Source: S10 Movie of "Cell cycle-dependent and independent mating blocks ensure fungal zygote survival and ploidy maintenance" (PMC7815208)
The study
The authors film mating of the fission yeast Schizosaccharomyces pombe, in which two nitrogen-starved haploid cells (gametes) pair and fuse into a diploid zygote. They compare mutants in meiotic signalling to ask how zygotes behave after fusion.

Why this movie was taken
It follows mating cells lacking mei2, which encodes an RNA-binding protein needed for meiosis, to score cell shape and cell cycle stage in the same zygotes. Left panel: DIC, showing cell outlines. Right panel: eGFP-Pcn1, a replication fork component, shown with inverted contrast (dark is signal); the signal is uniform in the nucleus outside S-phase and forms bright foci (dark here) during DNA replication. Blue and yellow outlines, and arrowheads, were added by the authors to mark zygotes and features to follow. Cells are on nitrogen-free agarose pads, by wide-field microscopy. The printed clock runs from 00:00 to 16:30 (hr:min) over 101 frames, so roughly 10 min apart. Scale bar 5 µm.

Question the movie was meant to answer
How do mei2Δ zygotes behave over time, and is there any relation between their behaviour and their cell cycle stage?

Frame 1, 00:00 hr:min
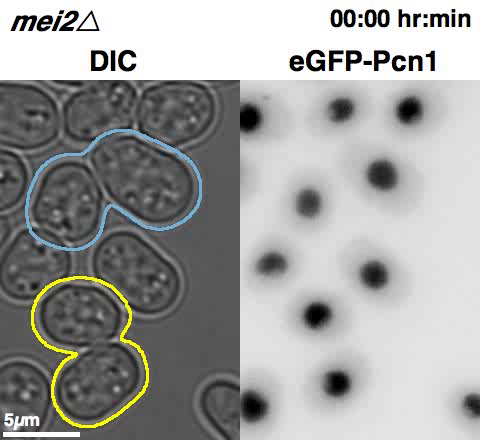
These are nitrogen-starved fission yeast gametes at the start of mating. Starvation normally arrests haploid cells in G1, and partners of opposite mating type exchange pheromones, grow toward each other, and digest the walls between them to fuse. Their nuclei then join, and the diploid zygote normally stops mating, replicates its DNA once before meiosis and makes four spores. Mei2, an RNA-binding protein switched on after fusion, drives that commitment to meiosis. Without it the zygote should fuse but fail to enter meiosis, so the movie asks what it does instead, and at which cell cycle stage. Pcn1 (PCNA), the sliding clamp of replication forks, reports that stage by gathering into foci during S-phase.

Both outlined pairs still appear to be two separate cells, each short and rounded as starved cells are, with a boundary between partners and one nucleus apiece, so neither fusion nor nuclear joining is evident. Pcn1 fills these nuclei without clear foci, so none is visibly replicating. That fits G1 arrest, although uniform Pcn1 alone cannot separate G1 from G2. The larger partner of the upper pair also has the larger nucleus, as expected if nuclear size scales with cell size. The outlines mark these cells as future zygotes in hindsight.

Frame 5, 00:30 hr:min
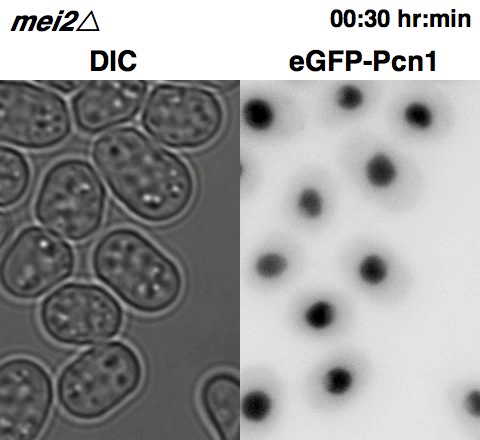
The gametes are still unfused and not visibly replicating after half an hour. Both future zygote pairs keep a boundary between partners and one separate nucleus in each cell, and no partner has grown a distinct mating projection. Any pheromone exchange or choice of growth site at this stage would be invisible here, because neither panel reports it.

Pcn1 stays spread through each nucleus without the foci that would mark replication forks, so a G1 arrest remains the likeliest state. Several nuclei show a paler notch on one side that changes position or fades over time. This is probably the nucleolus, which holds less Pcn1, turning in and out of view as the nucleus moves, rather than a sign of S-phase. The granules inside the cells, probably vacuoles and lipid droplets, keep rearranging while the outlines hardly change, so the starved cells appear alive and active inside but are growing little.

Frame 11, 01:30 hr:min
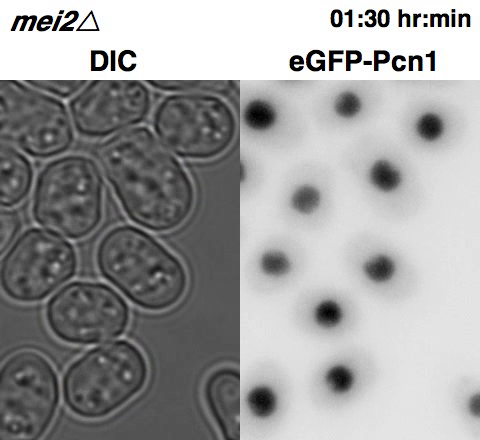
The gametes remain unfused and show no sign of replication, but the large partner of the upper pair may be starting to polarise. Its end wedged among neighbouring cells has become narrower and less sharply bounded, while an adjacent cell at that end has been pushed or has slid outward. In mating fission yeast, pheromone signalling focuses Cdc42 activity and actin-guided wall growth at one site, so this could be an early mating projection. Crowding or tilting out of focus could give the same outline, so only continued extension would settle it. In the lower part of the group, two touching cells have a blurred contact, but each keeps its own nucleus and nothing shows that the wall has opened.

Pcn1 stays diffuse in every nucleus, with no lasting foci, which still fits G1 arrest. The shifting notches and brief changes in nuclear shape fit nuclei turning or being tugged by microtubules. Some nuclei look paler, probably through bleaching or focus, and this does not indicate a cell cycle step.

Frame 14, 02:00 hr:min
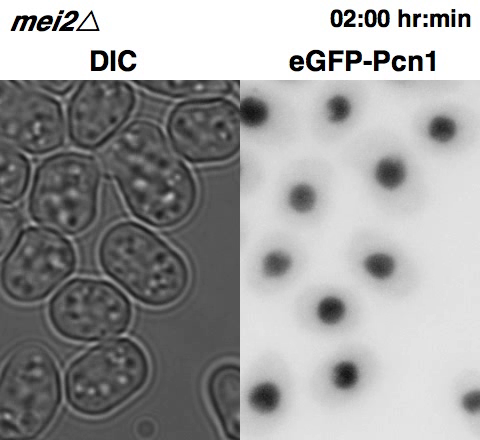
The large cell of the upper pair now looks more convincingly polarised. Its shoulder next to the smaller partner has bulged into the gap between them, leaving a small step where it meets the straighter flank, and this shape has persisted since 01:40. The cell just above has turned and the one on the far side has shifted outward, as if local growth is wedging the group apart. Sustained extension at one site strengthens the mating-projection reading, probably driven by pheromone-focused Cdc42 and local wall delivery, though passive repacking of the crowd could also contribute.

The blurred contact does not show that the wall has opened. Each partner keeps a separate nucleus, with a visibly paler Pcn1 signal in the smaller cell. The two touching cells lower in the group also keep separate nuclei across their indistinct contact. No nucleus forms lasting Pcn1 foci, so any polarisation here is occurring without visible replication, consistent with gametes held in G1.

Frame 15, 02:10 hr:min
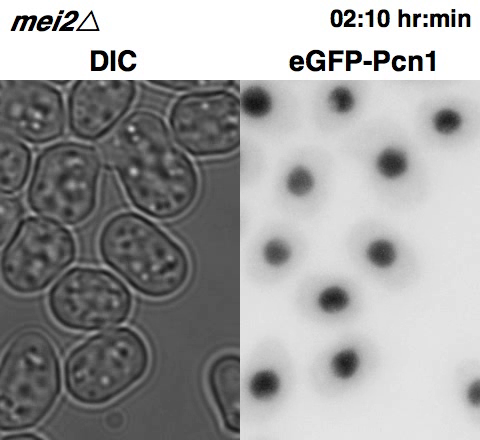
The gametes remain unfused in G1-like arrest, and these ten minutes add little to the case for polarised growth. The bulge of the large cell still presses into the gap beside its smaller partner but has not measurably lengthened. The cells have shifted together by nearly the same amount, which is field drift and not the group being wedged further apart. Each partner keeps its own nucleus, as do the two touching cells lower down, so there is still no evidence of fusion.

The nuclei are still mobile. In the smaller partner, the nucleus has moved slightly within the cell and drawn out toward one end, while two nuclei in the cells below have become rounder. Such brief distortions fit microtubules pushing or pulling on the nuclear envelope, although rotation or a focus change could look similar. Pcn1 remains diffuse without distinct foci, so these shape changes give no sign of DNA replication.

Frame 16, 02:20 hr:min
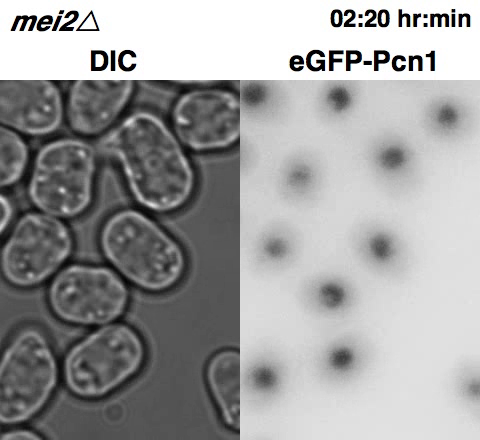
The large cell of the upper pair now looks like a gamete with a mating projection. A narrow, tapering extension leaves its shoulder and reaches the near corner of its smaller partner, while the rest of the cell keeps its rounded rod shape. The focal plane shifted in this interval, so the extension is probably the bulge already present at 02:10 seen more clearly, not ten minutes of growth. Its taper and aim at one partner favour pheromone-guided growth over the passive repacking I left open earlier. Such growth is known to depend on Cdc42 and actin cables delivering wall material to a small zone. The smaller partner shows no matching projection.

The cells have met but show no sign of fusing: each keeps its own body and nucleus, and no open channel is resolved. Pcn1 looks paler and hazier in every nucleus at once, which is the focus change and not a loss of protein. No S-phase foci are evident, although this blur could hide small ones.

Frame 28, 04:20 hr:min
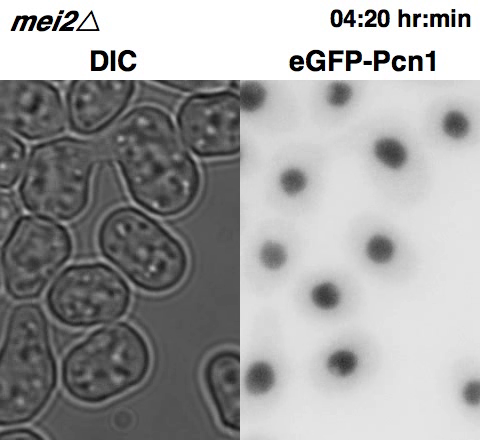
The upper pair have built a broad mating bridge, while a second gamete has begun polarised growth. The large partner's projection has thickened into a smooth-edged neck, and the smaller partner's near shoulder now flares into it, so both sides probably add wall at the contact, unlike the one-sided growth I saw at 02:20. No dividing wall is clear across the neck, but DIC may miss a thin one. Each partner keeps its own nucleus, and the two have not moved steadily together. In wild-type matings nuclei usually come together soon after cytoplasms mix, so the cells are probably still unfused, with wall digestion unfinished or underway.

The lowest cell on the far side of the group has lengthened into a tapered, pear-like shape, its narrow end reaching the cell above, which has itself stretched toward it. This sustained extension fits a second pheromone-guided pair.

Pcn1 is sharp again with focus restored, and stays diffuse, so polarisation proceeds without visible S-phase.

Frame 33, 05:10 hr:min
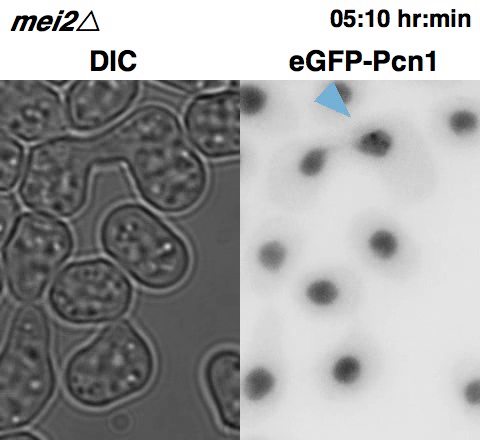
The upper pair has now fused into a zygote, and its nuclei are moving together. From about 04:40 the nuclei approach through the neck, closing roughly a third of their separation. By 05:00 both are drawn into points facing each other, joined by a faint Pcn1 strand. In wild-type zygotes, microtubules and minus-end motors pull nuclei together by their spindle pole bodies, which would explain the points. The strand may be an early nuclear connection, but blur between close tips could mimic it. The cell bodies are connected by a smooth, open-looking neck.

At 05:10 the larger nucleus, marked by the authors' arrowhead, abruptly shows Pcn1 foci, the first sign of S-phase in the movie. The smaller nucleus stays diffuse, so the two are not visibly replicating in step, and replication has begun before they have merged into one body. Loss of Mei2 therefore does not prevent replication from starting.

Lower down, another cell has grown a pointed projection against its upper neighbour, probably a third mating attempt.

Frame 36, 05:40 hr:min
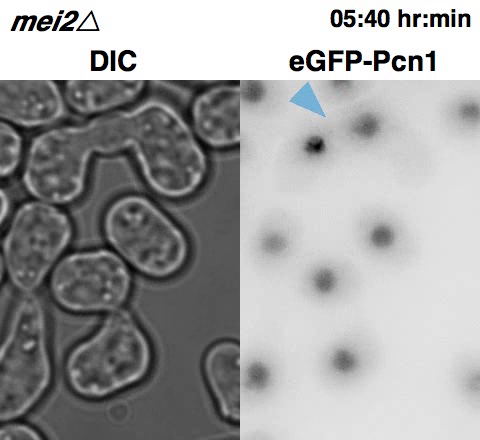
Replication now runs in both nuclei of the zygote. By 05:20 the smaller nucleus has gathered Pcn1 into strong foci, no more than about ten minutes after the larger one, so the two entered S-phase almost together and the offset I noted at 05:10 was brief. S-phase regulators shared through the fused cytoplasm probably explain this timing, since surrounding unfused cells keep diffuse Pcn1. Mei2 has been reported as needed for premeiotic S-phase (PMC6170507), so this may be a mitotic-type replication, but foci alone cannot distinguish the two.

At 05:20 and 05:30 small Pcn1 spots lie on the strand between the nuclei. This favours a real connection carrying replicating DNA over blur. The nuclei are still being drawn together, from about 4.2 to 3.5 µm between centres in half an hour, roughly a third of the speed just after fusion, and they remain two bodies.

At 05:40 the larger nucleus is diffuse while the smaller keeps foci. The larger may be finishing S-phase first, but a focus shift softens the whole field and could hide its foci.

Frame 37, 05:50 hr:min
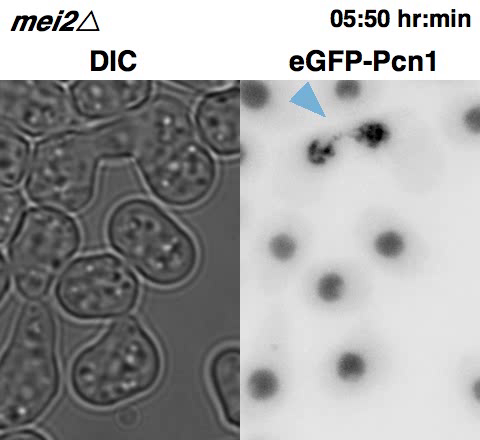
Both nuclei of the zygote are in the middle of replication together. With focus restored, Pcn1 fills the larger nucleus with dense foci and the smaller one with a few coarse clusters, so the larger nucleus was not finishing S-phase first at 05:40; the blur had hidden its foci. S-phase has therefore probably run for at least 40 minutes there. The smaller nucleus's clusters curve around a pale gap, probably the nucleolus, where less Pcn1 is bound.

Small Pcn1 spots again lie on the strand between the nuclei. Their return supports a narrow nuclear connection into which replicating chromatin extends, though a complete link is not resolved. The nuclei have not moved measurably closer, so replication is proceeding while nuclear merging is incomplete or stalled. The neighbouring unfused cells, including those with projections, are now equally sharp and keep uniform Pcn1, which strengthens the link between entering S-phase and having fused.

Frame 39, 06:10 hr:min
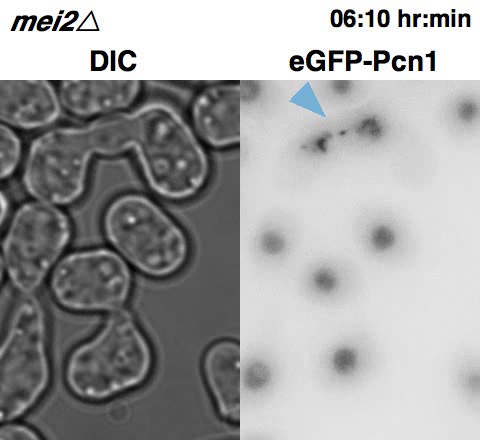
Both nuclei of the zygote are still replicating, an hour after the first foci at 05:10. At 06:00 Pcn1 marks many separate foci in each nucleus, and those in the smaller one are finer and more widely spread than ten minutes earlier, as expected if forks are now active at different chromosomal sites. Foci persist at 06:10, and their paleness is mostly a focus shift, since the unfused neighbours' nuclei fade too. In nutrient-rich cultures S-phase is much shorter, so starvation may be slowing this one, perhaps through limited nucleotides.

A distinct Pcn1 spot stays on the strand in both frames, strengthening the case for replicating chromatin in a narrow nuclear bridge. The nuclei have hardly moved closer, so nuclear merging still lags behind replication. The smaller nucleus also looks drawn out away from the neck at 06:10, possibly by microtubules. The zygote's outline now runs unbroken through the neck with no visible cross-wall, supporting complete cell fusion.

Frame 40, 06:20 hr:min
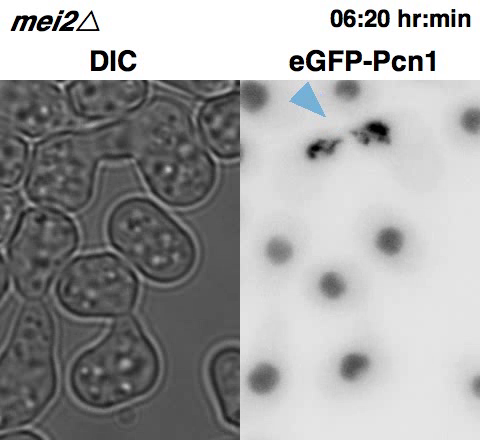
Both nuclei of the zygote remain deep in S-phase, 70 minutes after the first foci. Pcn1 is packed into dense clusters at the ends facing away from the neck, with finer foci tapering toward it. Sharper focus explains much of the apparent gain in signal, since the unfused neighbours' nuclei sharpen too, so this need not mean more active forks. The neighbours' Pcn1 stays diffuse.

The nuclei now taper toward each other. The smaller one has lost the drawn-out tail I described at 06:10, so any pull away from the neck was brief or a blur effect. The separate spot between them is gone: foci reach in from both sides and leave a pale gap. Chromatin in a bridge may have moved or stopped replicating, or the bridge may lie out of focus, so the link remains unproven. The centres of the nuclei are no closer, so replication is still outpacing nuclear merging. The zygote shows no clear new growth.

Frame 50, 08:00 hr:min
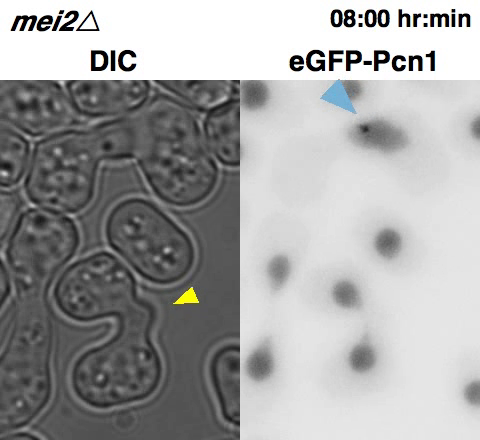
The first zygote has completed nuclear merging and is now leaving S-phase. A spot reappeared between its nuclei, then by 07:10 Pcn1 foci formed one continuous row, and by 07:30 they had gathered into a few large clusters in a single compact body. This confirms a real nuclear bridge; merging was slow, not blocked. By 08:00 one elongated nucleus shows mostly diffuse Pcn1 and one remaining focus, probably late-replicating DNA such as rDNA or heterochromatin. Replication has lasted almost three hours.

Two more pairs below have fused, one after the other. In the pair marked by the authors, the wall across the neck is still visible at 07:00, then disappears, and by 07:20 both nuclei point toward each other. The neighbouring pair follows between 07:50 and 08:00, when its nuclei abruptly move closer. Neither shows Pcn1 foci yet. A rounded bulge has been growing from the outer side of the marked pair's neck since about the time of its fusion. It could be wall expansion during fusion, but it points away from the partner axis and could be new polarised growth by a zygote still in G1. The first zygote made no such outgrowth while replicating.

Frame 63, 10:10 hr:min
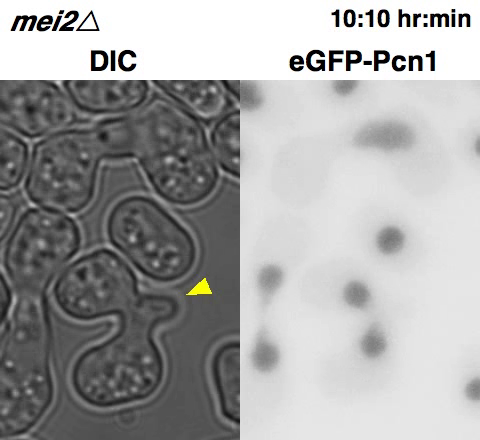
The two marked zygotes now behave differently. The lower one is growing a mating-like projection before any visible replication. Its outgrowth sharpens from a blunt bulge into a narrow, rounded finger by about 09:10 and keeps extending outward. This sustained tip growth makes local wall expansion left over from fusion unlikely. Its two nuclei stay separate with uniform Pcn1, so after its fusion it is probably in G1. Without Mei2, persistent pheromone signalling could still be focusing Cdc42 at a new site, as if the zygote sought another partner, though no partner touches the tip yet.

The upper zygote loses its last Pcn1 focus between 08:20 and 08:40, ending an S-phase of over three hours. Its single elongated nucleus then stays diffuse, which after replication means G2, and it makes no projection.

In the pair beside the lower zygote, the nuclei draw closer along a thin Pcn1 strand, still without foci or an outgrowth. Being unreplicated may therefore permit projection without immediately triggering it.

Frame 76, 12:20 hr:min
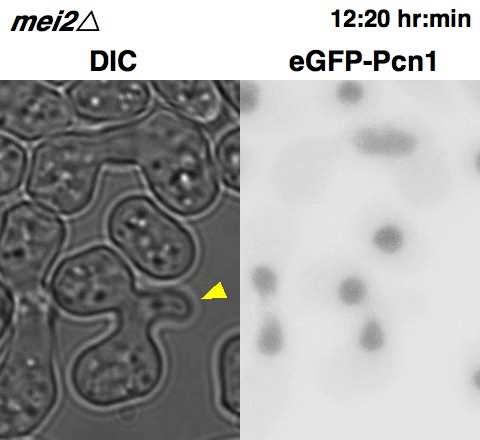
The marked lower zygote keeps growing its projection while still in what is probably G1, about five hours after its fusion. The finger lengthens from roughly 1.9 to 2.6 µm over this interval with little change in width, and cytoplasmic granules now fill its shaft. That fits wall addition confined to the tip, probably at a stable Cdc42 zone. The tip passes alongside the nearby unmated cell and touches no partner. The zygote may be responding to its own pheromones, since it inherits the genes of both mating types.

Its two nuclei stay separate, the lower one pointed toward the other, and a faint link shows intermittently between them. Neither forms Pcn1 foci. The first zygote began replicating while its nuclei were still approaching, so G1 length varies between these zygotes.

The neighbouring pair's nuclei move closer without foci or an outgrowth. The upper zygote keeps one elongated nucleus with diffuse Pcn1 and no projection, still consistent with G2 restraining mating growth.

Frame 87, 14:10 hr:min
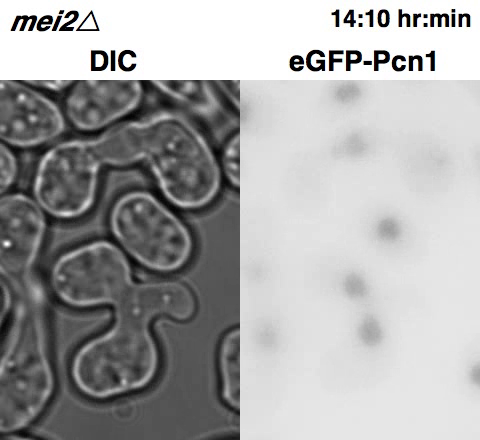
The upper zygote's single nucleus has just divided in two, most likely by mitosis after about five hours in G2. The nucleus becomes irregular from 13:00 and stretches into a thin, tilted body by 13:50. At 14:00 two smaller Pcn1 bodies are already apart, one by the neck and a fainter one inside the larger partner's body. So abrupt a separation of a nucleus that had been one compact body for hours fits anaphase, although no spindle marker shows it. At 14:10 a focus shift blurs both bodies, leaving the far one a faint haze. The zygote still makes no projection.

The marked lower zygote holds its projection without replicating, but the finger is now growing much more slowly. It gains only a little length, mostly by about 13:10, while its tip curves slightly away from the unmated cell. The bend suggests that the growth zone, probably Cdc42-based, shifted before growth slowed; limited starvation reserves could explain the slowing. Its two nuclei come no closer, and uniform Pcn1 still fits G1.

In the neighbouring pair, a Pcn1 strand links the pointed nuclei more clearly at 13:00 and 13:50, supporting a slow nuclear connection before replication.

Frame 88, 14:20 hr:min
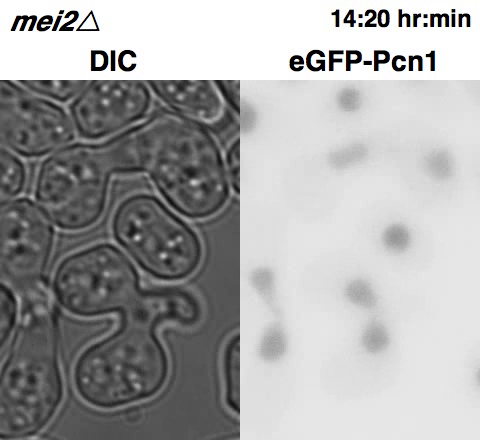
The upper zygote now clearly holds two nuclei, so its split at 14:00 was a division and not a focus effect. One elongated Pcn1 body lies at the neck beside the smaller partner, and a rounder one sits deep in the larger partner's body, farther away than before. Each carries about half the Pcn1 signal of the single nucleus at 13:50, as expected if mitosis shared one nucleus equally. No spindle marker confirms this, and incompletely joined nuclei pulling apart is a less likely alternative, given the single compact body seen for hours. Without Mei2, a replicated zygote may therefore return to the mitotic cycle even under starvation. Faint lines now cross the neck between the nuclei; they could be an early septum but do not establish one.

The lower zygote still keeps its projection and two uniform nuclei, with no lasting growth beyond the focus change. In the neighbouring pair, a fine strand again links the facing nuclei, without S-phase foci.

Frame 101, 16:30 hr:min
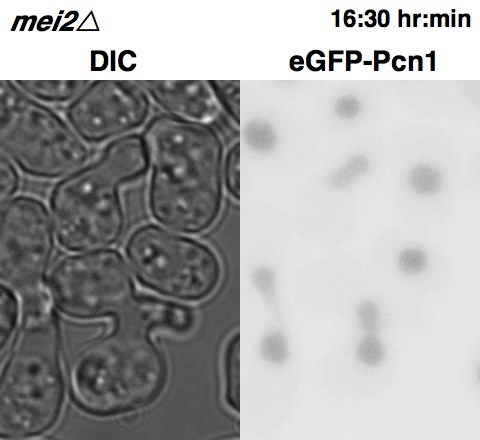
The upper zygote has divided, which makes mitosis the best explanation for its two nuclei. The faint lines across its neck at 14:20, which I left open, were probably an early septum. A cross-wall is distinct by about 14:40 and lies between the nuclei at the larger partner's end of the neck. Between 15:20 and 15:30 the daughters part and hinge, probably as septum wall is digested and turgor rounds the new ends, and nearby cells are pushed aside. One daughter keeps the neck and an elongated nucleus. Neither shows Pcn1 foci, although in well-fed fission yeast S-phase overlaps septation, so starvation may be holding them in G1, probably as diploids.

The lower zygote's upper nucleus moves down from about 15:20 until, by 15:50, the two nuclei form a touching dumbbell, which persists without foci. Its finger stops lengthening; the displaced unmated cell crowds it, but no fusion is visible. Thus the replicated zygote divided without projecting, while the apparently G1 zygote projected without dividing, consistent with cell cycle stage gating mating growth, though two zygotes cannot prove it.

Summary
Starved fission yeast gametes arrest in G1, grow toward partners under pheromone signalling and fuse. Mei2 normally then commits the zygote to meiosis. Without it, these zygotes still formed, but none visibly made spores by 16:30.

The upper pair built a mating bridge by 04:20 and fused around 04:40–05:00. Pcn1 foci appeared in one nucleus at 05:10 and in the other by 05:20, so replication began before the nuclei merged. They became one body by about 07:30, and the last focus disappeared by 08:40. After about five hours with diffuse Pcn1, probably in G2, the nucleus stretched at 13:50 and was two by 14:00, each with about half the Pcn1 signal. A septum was distinct by 14:40, and two daughters parted by 15:30.

The lower pair fused between 07:00 and 07:20. Its zygote grew a new finger from the neck, clear by 09:10, which slowed after 12:20. Its nuclei never showed Pcn1 foci, so it probably stayed in G1, and they touched only by 15:50.

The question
The movie answers partly. mei2Δ zygotes took one of two courses. One replicated (05:10–08:40), made no projection, and divided, probably by mitosis (13:50–15:30). The other grew a mating-like projection (about 07:10–14:10) without visible S-phase, implying G1. So re-mating behaviour went with the unreplicated state, and return to the mitotic cycle went with replication. The 05:50, 10:10, 14:20 and 16:30 frames show the contrast best. The authors' other films agree that some mei2Δ zygotes form a division ring and others project.

This is a correlation from two zygotes. A neighbouring zygote that fused by 08:00 also lacked foci but made no outgrowth, so G1 may permit projection without forcing it. The finger visibly fused with no one, and neither pheromone signalling nor Cdc42 was imaged.

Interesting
1. Both nuclei of the upper zygote entered S-phase within about ten minutes while still separate, with Pcn1 spots between them. The authors' wild-type zygotes also start S-phase before their nuclei join, so this is not peculiar to mei2 loss. Shared cytoplasmic S-phase regulators could explain it. The synchrony is clear; the cause is a guess. Labelling a CDK-activity reporter alongside Pcn1 in more zygotes would test it.

2. Nuclear merging and replication were slow. Merging took over two hours after the first foci in the upper zygote, and reached only a touching dumbbell eight and a half hours after fusion in the lower; foci lasted over three hours. In the authors' starved wild-type film, nuclei of a zygote joined about 30 minutes after its first foci, and foci lasted about an hour and a half, so starvation alone is a poor explanation. Poor motor pulling or mei2 loss could be responsible. I am fairly sure of the delay, unsure of the cause, and strains and days may differ. Nuclear envelope, spindle pole and microtubule markers in wild type and mei2Δ on one pad would separate these.

3. The upper zygote's septum formed at the larger partner's end of the neck, leaving one daughter with the neck. Nuclear position or zygote geometry may have set the plane. The placement is clear, but it is one division. Imaging Mid1, the myosin ring and a spindle marker, with nuclei displaced by centrifugation, would test this and confirm mitosis.

